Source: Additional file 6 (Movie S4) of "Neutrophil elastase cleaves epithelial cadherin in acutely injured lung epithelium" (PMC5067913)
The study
The authors ask whether neutrophil elastase (NE), a protease released by neutrophils, acts on the cell-cell adhesion protein E-cadherin in lung epithelium, and what this means for the epithelial layer. They use cultured cells, mice and patient lavage samples.

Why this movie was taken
It is one of a set of time-lapse films of confluent monolayers of the human bronchial epithelial line 16HBE, given NE, NE pre-incubated with its inhibitor SLPI (secretory leukocyte proteinase inhibitor), or SLPI alone. This one is SLPI alone, with no NE added. Before filming, the cells were labelled with an antibody against the extracellular part of E-cadherin and a FITC secondary antibody, so green marks labelled E-cadherin. Single panel, widefield fluorescence, 10X objective, 37 °C and 5% CO2. Images were taken every 15 min for 6 h; no clock or scale bar is visible in the first and last frames.

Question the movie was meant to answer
With SLPI alone, what happens over time to the E-cadherin label and to the arrangement of the cells in the monolayer?

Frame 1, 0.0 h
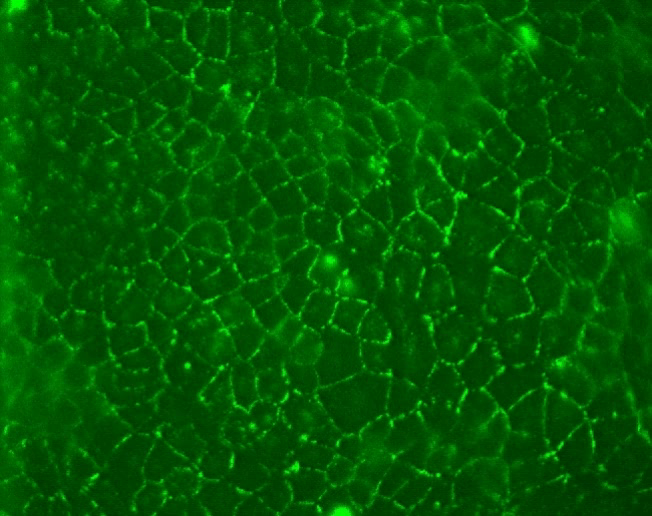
These 16HBE bronchial epithelial cells form a confluent sheet, held together by E-cadherin, whose extracellular domains bind those of neighbouring cells in a calcium-dependent way while their tails connect through catenins to actin. In other epithelia this pool is not fixed: E-cadherin is endocytosed, recycled and replaced as contacts remodel. NE could threaten such a sheet by cutting the exposed ectodomain. Here the cells receive only SLPI, the inhibitor that would block NE, so the film tests whether the junctions and cell arrangement hold without added protease. The antibody was bound before filming, so it follows E-cadherin accessible at the start and its later fate; molecules delivered to the surface afterwards stay unlabelled.

At the start, the sheet is joined and intact over most of the field: E-cadherin outlines closely packed polygonal cells that share borders and meet at vertices. Many borders are beaded or interrupted, which probably reflects clustered cadherin and uneven antibody access rather than gaps between cells. Cells range from small and tightly packed to broad and flat. Scattered puncta may be surface clusters, internalised complexes or antibody aggregates, and the few bright, blurred bodies are probably rounded or dying cells above the focal plane. Toward one edge the outlines dissolve into dots and haze, at least partly from focus, so junctions there cannot be judged.

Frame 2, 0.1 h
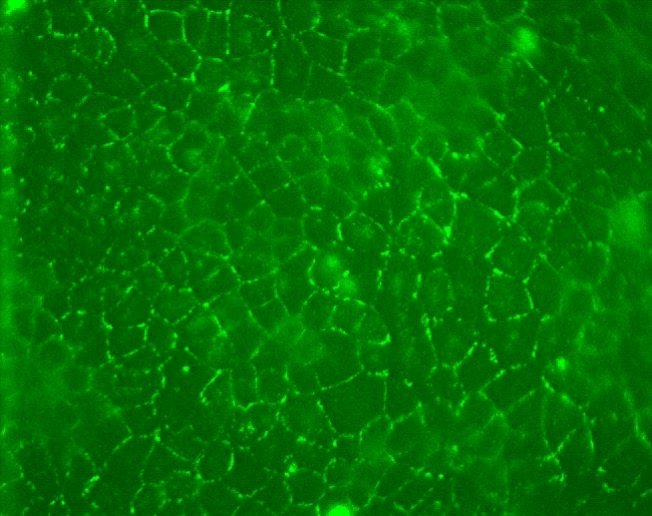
The sheet holds together over this first short interval: the cells keep their neighbours and E-cadherin still marks the same shared borders and vertices. The cells toward the middle of the monolayer, including the tightly packed ones, can be matched one to one, with no gap opening and no convincing neighbour exchange. That is expected if cadherin pairs stay anchored to actin and nothing is cutting their ectodomains.

Some borders look fainter or more beaded, but the haze over the cells has risen and the focal plane has shifted, so this cannot be read as E-cadherin loss. One flank of the sheet blurs while, near the opposite edge, several cell outlines become clearer. This supports focus as part of the reason those junctions were unreadable at the start. Slight regrouping of labelled cadherin into clusters, or early endocytosis, is possible, but one interval cannot separate either from the focus change.

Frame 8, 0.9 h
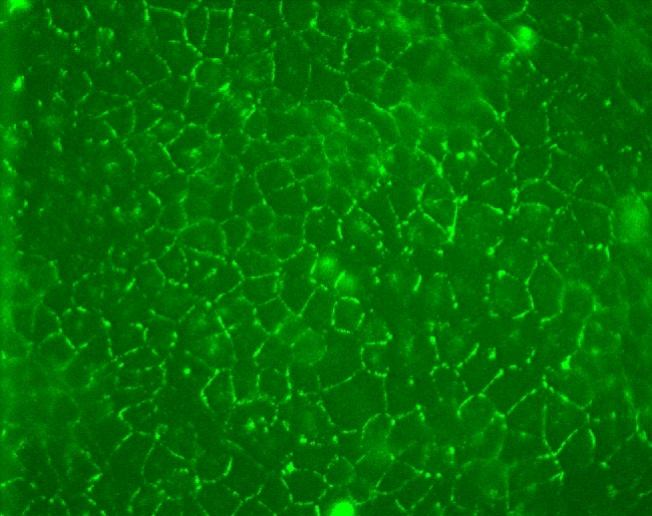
The monolayer stays joined while labelled E-cadherin starts to thin in one area, between the paired bright bodies, the triangular cell and the large four-sided cell. Borders that had blurred earlier sharpen again over most of the sheet, yet this area ends with about a fifth less traceable outline than at 0.0 h, so a dark patch appears that focus does not explain. The tightly packed cells above it keep essentially all of theirs. Beside the paired bodies, a compact cell keeps its four-sided outline, while the long curved border of its neighbour, facing the patch, loses label. The bright-edged triangular cell keeps its position.

Near the large four-sided cell, a beaded stretch of border collapses into a clump, and some of that cell's own edges become dotted while others stay sharp. Sharp and broken borders lying side by side fit regrouping of labelled cadherin: the antibodies may crosslink it into clusters, and normal endocytosis may remove some. Unlabelled, newly delivered cadherin could still hold the dimmer contacts. No gap visibly opens, so local label loss here, without added NE, need not mean loss of adhesion.

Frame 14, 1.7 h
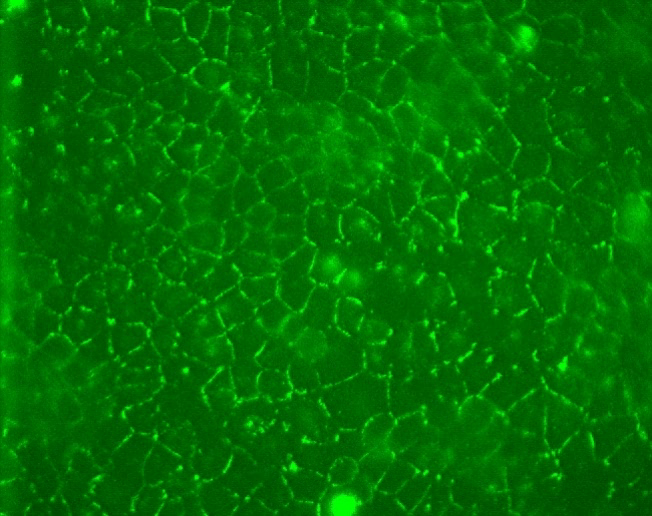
The monolayer keeps its arrangement while labelled E-cadherin goes on breaking up along some contacts, slowly and without a sudden detachment. The large four-sided cell shows this best: its nearly continuous outline has become separate short bars and dots, yet these still lie where its borders were. The compact cell beside the paired bright bodies loses label along part of its outline and looks rounder, and the bright-edged triangular cell keeps its long border, slightly shortened and more clumped. Each remains among recognisable neighbours, and the tightly packed cells still form a connected mesh.

Cells that had separated would probably pull back and leave rounded free edges, and none is evident. Antibody-driven clustering, with some endocytosis, therefore still fits better than junction failure, and unlabelled cadherin probably fills the dark stretches. Bleaching could add to uniform dimming, but would not by itself make bright bars beside blank ones. The dark patch between these cells has so few outlines that a small gap there cannot be excluded.

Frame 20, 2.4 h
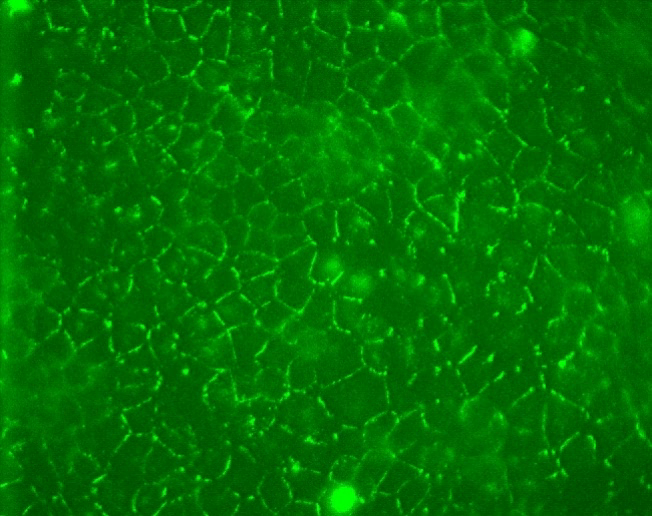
The monolayer keeps its overall arrangement while individual contacts continue to change shape, so its junctions are being remodelled rather than released. The compact cell beside the paired bright bodies first loses E-cadherin label along the side facing the dark patch; its curved upper border then straightens, leaving an open bracket. That argues against my earlier impression that it was rounding up. A straighter border suggests tension from actomyosin in cells still attached, although the unlabelled side cannot be judged.

The bright-edged triangular cell keeps its long border, now straighter, and its two labelled sides meet more clearly in a V. Retained cadherin can evidently realign with a moving contact, so fragmentation is not progressing everywhere. The large four-sided cell remains a broken ring of dots and bars, consistent with antibody-driven clustering and some endocytosis. The dark patch does not clearly widen and no retracting edge appears, which makes a spreading tear unlikely with SLPI alone.

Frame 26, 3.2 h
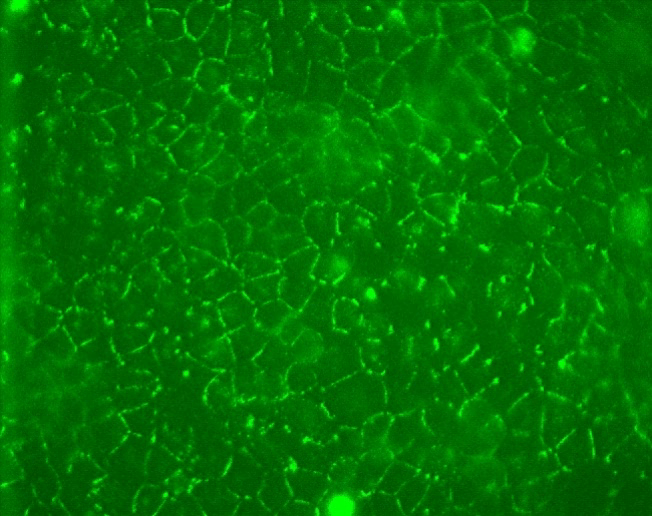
The monolayer keeps its arrangement while contacts around the dark patch go on shifting, and a small body there abruptly condenses and moves. Between about 2.6 and 2.9 h, the paired blurred body nearer the compact cell sharpens into a compact bright spot and shifts away from its partner by nearly half that cell's width, then stays compact. Its partner remains diffuse, so a general focus change is unlikely; a dying cell or fragment that shrinks and loosens, or loose material settling onto the sheet, would fit. Isolated death would not need protease.

The compact cell tilts and bends its upper border, and the open bracket becomes a nearly closed, rounder outline. Because no fresh antibody is present, label returning to that side must be older cadherin redistributed or brought into focus. This weakens the idea that the contact had been lost, and revises my reading of steadily straightening borders. The bright-edged triangular cell shortens its labelled sides and clumps cadherin at one edge, consistent with contraction plus clustering. No retracting edge appears, and the patch does not clearly widen.

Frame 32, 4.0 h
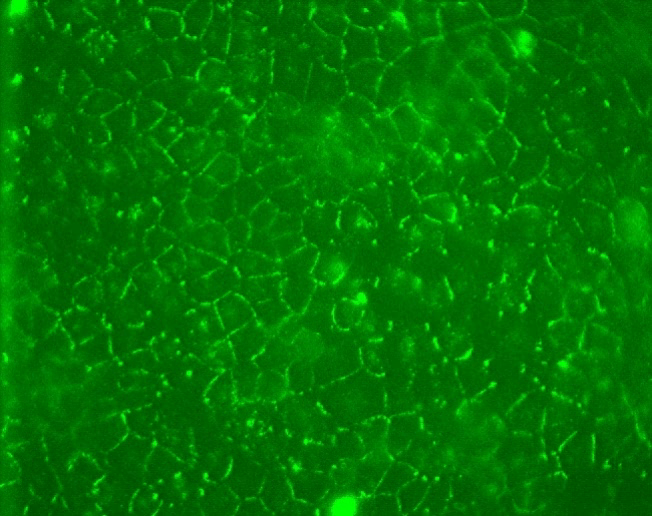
The monolayer still holds its arrangement, but at the margin of the dark patch a vertex of the bright-edged triangular cell comes apart. Its clumped edge first tightens into a straight bar by about 3.4 h. Then, in one step around 3.7 h, the place where its upper border nearly met its lower labelled side and a neighbouring border pulls open: the upper border stays with the cell above, while the two lower pieces form an arch over the cell below, already separated at its crest. The distance between upper and lower labelled borders roughly doubles, and by 4.0 h the sharp V has gone and the cell looks rounder.

At such a crossing, tension can pull two opposite cells apart while the other two meet, the first step of a neighbour exchange in other epithelia. A new contact made of unlabelled cadherin would be invisible here, so this may be rearrangement, but a small local gap cannot be excluded. The compact cell tilts its outline, then rounds it, so its earlier straightening was fluctuation rather than a trend. The condensed body drifts against this cell's upper edge; engulfment is possible but not shown. The patch does not clearly widen, and no tear spreads.

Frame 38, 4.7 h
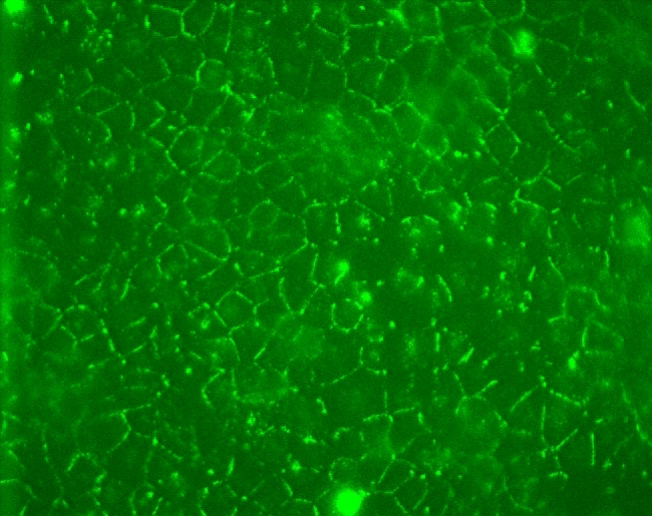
The monolayer keeps remodelling its contacts without coming apart, and the second of the paired bodies now condenses. Still diffuse at about 4.3 h, it is compact and sharper by 4.5 h and stays so, well after its partner changed. Two separate, stepwise changes again argue against a shared focus shift; isolated dying cells or fragments shrinking is likely, though settling material would look similar.

The compact cell beneath them passes through a broken, angular outline and ends as a rounder, beaded ring, so clustered cadherin still shifts along its edge. At the upper margin of the dark patch, the oval outline of the formerly triangular cell breaks up: by about 4.2 h its upper border has bowed away with the cell above and its bright edge has spread into a diffuse smear. The arch just below closes into a small cap over a cell body dotted with label, so the two labelled borders stay apart and the opened vertex has not re-formed. These two cells have probably lost their shared label for good or exchanged neighbours through unlabelled contacts; rounding of one cell is also possible. Nearby, a smooth dome gives way to an angled border meeting neighbouring contacts. Polygonal cells elsewhere remain joined, and no tear spreads from the patch.

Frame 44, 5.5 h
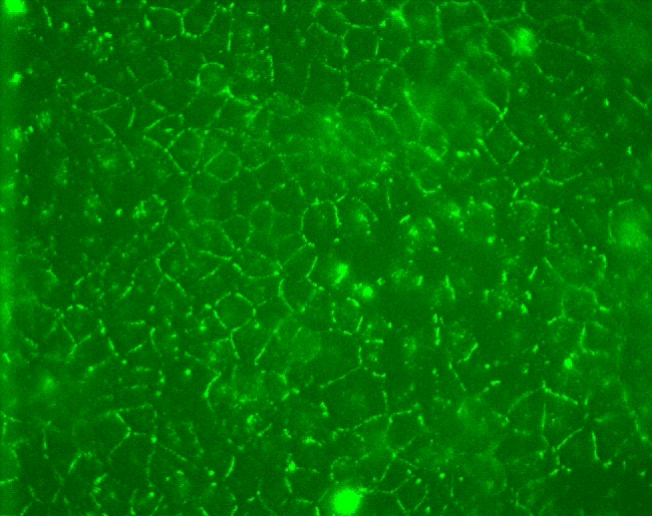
The sheet keeps adjusting its contacts locally while staying connected, now close to the end of the 6 h of filming. The cell just left of the paired bodies relaxes its V-shaped lower border into a rounded cup by about 5.0-5.1 h, then narrows it again by 5.5 h. This reversible bulging suggests that actomyosin tension fluctuates between cells that still pull on one another, rather than a cell letting go. Just above it, label that formed a flat, open bracket lines up into a tall arch, while a contact lower in the sheet gains a longer beaded outline. With no new antibody, older cadherin is probably being redistributed or brought into focus.

The compact cell closes into a beaded ring, then breaks into a bar and arc, so its label still shifts without a lasting trend. Both condensed bodies stay compact, which fits dead cells or debris. No retracting edge or spreading tear appears with SLPI alone, though unlabelled contacts in the dark patch remain unjudged.

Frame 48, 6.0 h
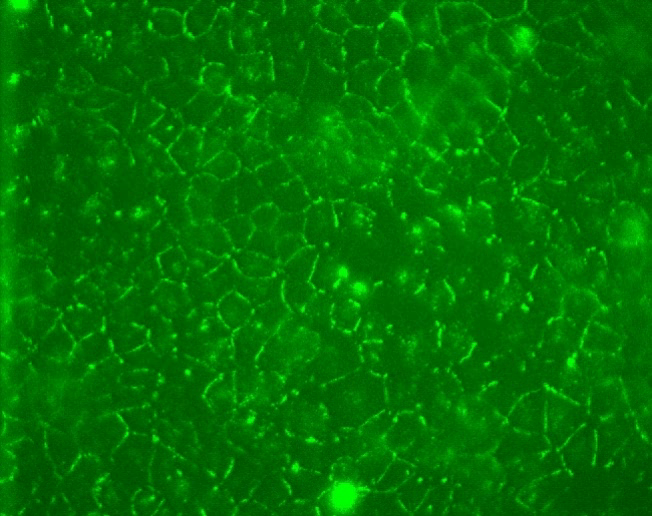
The monolayer finishes 6 h in SLPI alone still joined over most of the sheet, with its cells reshaping contacts to the end. At the upper far side of the dark patch, an arched border straightens by about 5.7 h and stays so, while a short border inside the patch straightens and then bends again. Changing actomyosin tension across attached contacts probably explains both. The compact cell regains a rounder, nearly closed beaded outline, so its clustered E-cadherin keeps redistributing or moving through focus without steady loss.

The body that condensed first, beside the compact cell, blurs and widens at about 5.7 h, then rounds up again by 6.0 h, ending about a third closer to its partner, which stays compact and in place. A loosely attached body moving or tilting is therefore at least as plausible as stable shrinkage after death.

Most recognisable cells keep their neighbours, and the patch does not clearly widen. SLPI alone therefore leaves the sheet's arrangement largely intact despite fragmented label, although unlabelled contacts and total E-cadherin remain unmeasured.

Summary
16HBE bronchial cells form a sheet in which E-cadherin joins neighbours and, through catenins, couples to actin. The antibody follows only E-cadherin accessible before filming. At 0.0 h it outlines a mostly continuous polygonal mesh. By 0.9 h label has begun to thin in one area, right of the paired bright bodies, and by 3.2 h many outlines are bars and dots, most clearly in the large four-sided cell. At about 3.7 h a vertex of the bright-edged triangular cell pulls open, and by 4.7 h its outline has broken up. To 6.0 h, surviving borders still bend, straighten and change label, probably as actomyosin tension shifts. The paired bodies condense one at a time and drift, so they are probably dead cells or loose debris.

Viewed from end to end, the dark patch is where label loss concentrates: its traceable outline falls by about a third by 2.4 h and about 40% by 6.0 h, against roughly 15-20% in two other areas. The patch becomes emptier of label more than it spreads, and its background does not darken as an opening gap would. Antibody-driven clustering, endocytosis and focus drift could all contribute; their shares are unknown. Overall brightness does not fall, so bleaching is not evident, though display scaling could hide it.

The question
With SLPI alone, E-cadherin label does not stay unchanged: it becomes more discontinuous and punctate, slightly by 0.9 h and widely by 3.2 h, with little further overall change to 6.0 h. The arrangement is better preserved. Cells at the lower far side keep a recognisable set of borders from 0.0 to 6.0 h, and no spreading tear or sheet retraction is seen. Rearrangement or small gaps within the poorly labelled area cannot be excluded. The study's companion films give this meaning. With NE, about half the traceable outline is lost, dark spaces open between cells and the bright-field film shows cells rounding up and separating. With NE pre-incubated with SLPI, the mesh largely persists with only mild fragmentation, as here. Fragmentation alone is thus no proof of NE cleavage, whereas widening dark spaces set the NE film apart. Each condition is one field, and no untreated film is among them, so an effect of SLPI itself is not ruled out.

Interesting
1. Contact stability varies between cells. The four-sided cell's outline becomes speckles by 3.2 h, while borders at the lower far side persist to 6.0 h. Local cadherin turnover or tension may differ. The difference is fairly certain, its cause is not. Test with E-cadherin-GFP, FRAP and confocal stacks, without antibody.

2. Speckles build up over the four-sided cell, from none in its middle until 0.9 h to several from 2.4 h on, as its outline breaks up; a cell at the upper far side gathers a similar cluster by 4.0 h. This suggests endocytosis of antibody-bound cadherin. Confidence is moderate, since surface clusters look alike. Test with acid stripping of surface antibody, Rab5 co-staining, a dynamin inhibitor and monovalent Fab fragments.

3. The triangular cell's vertex opens in a single interval at about 3.7 h and its labelled borders do not rejoin. This could be a neighbour exchange through unlabelled contacts or a small local gap. Confidence in the event is high, in its meaning low. Test with a membrane dye and an E-cadherin-GFP line filmed together.

4. The small, tightly packed cells above the centre form a clear mesh at 0.0 h, but much of it is a speckled haze by 3.2 h and remains so at 6.0 h. Crowded cells may be piling up, or the sheet may be lifting into a dome by fluid transport. Confidence is low, because focus drift could explain it. Test with z-stacks, nuclear and membrane dyes, and ion-transport inhibitors.

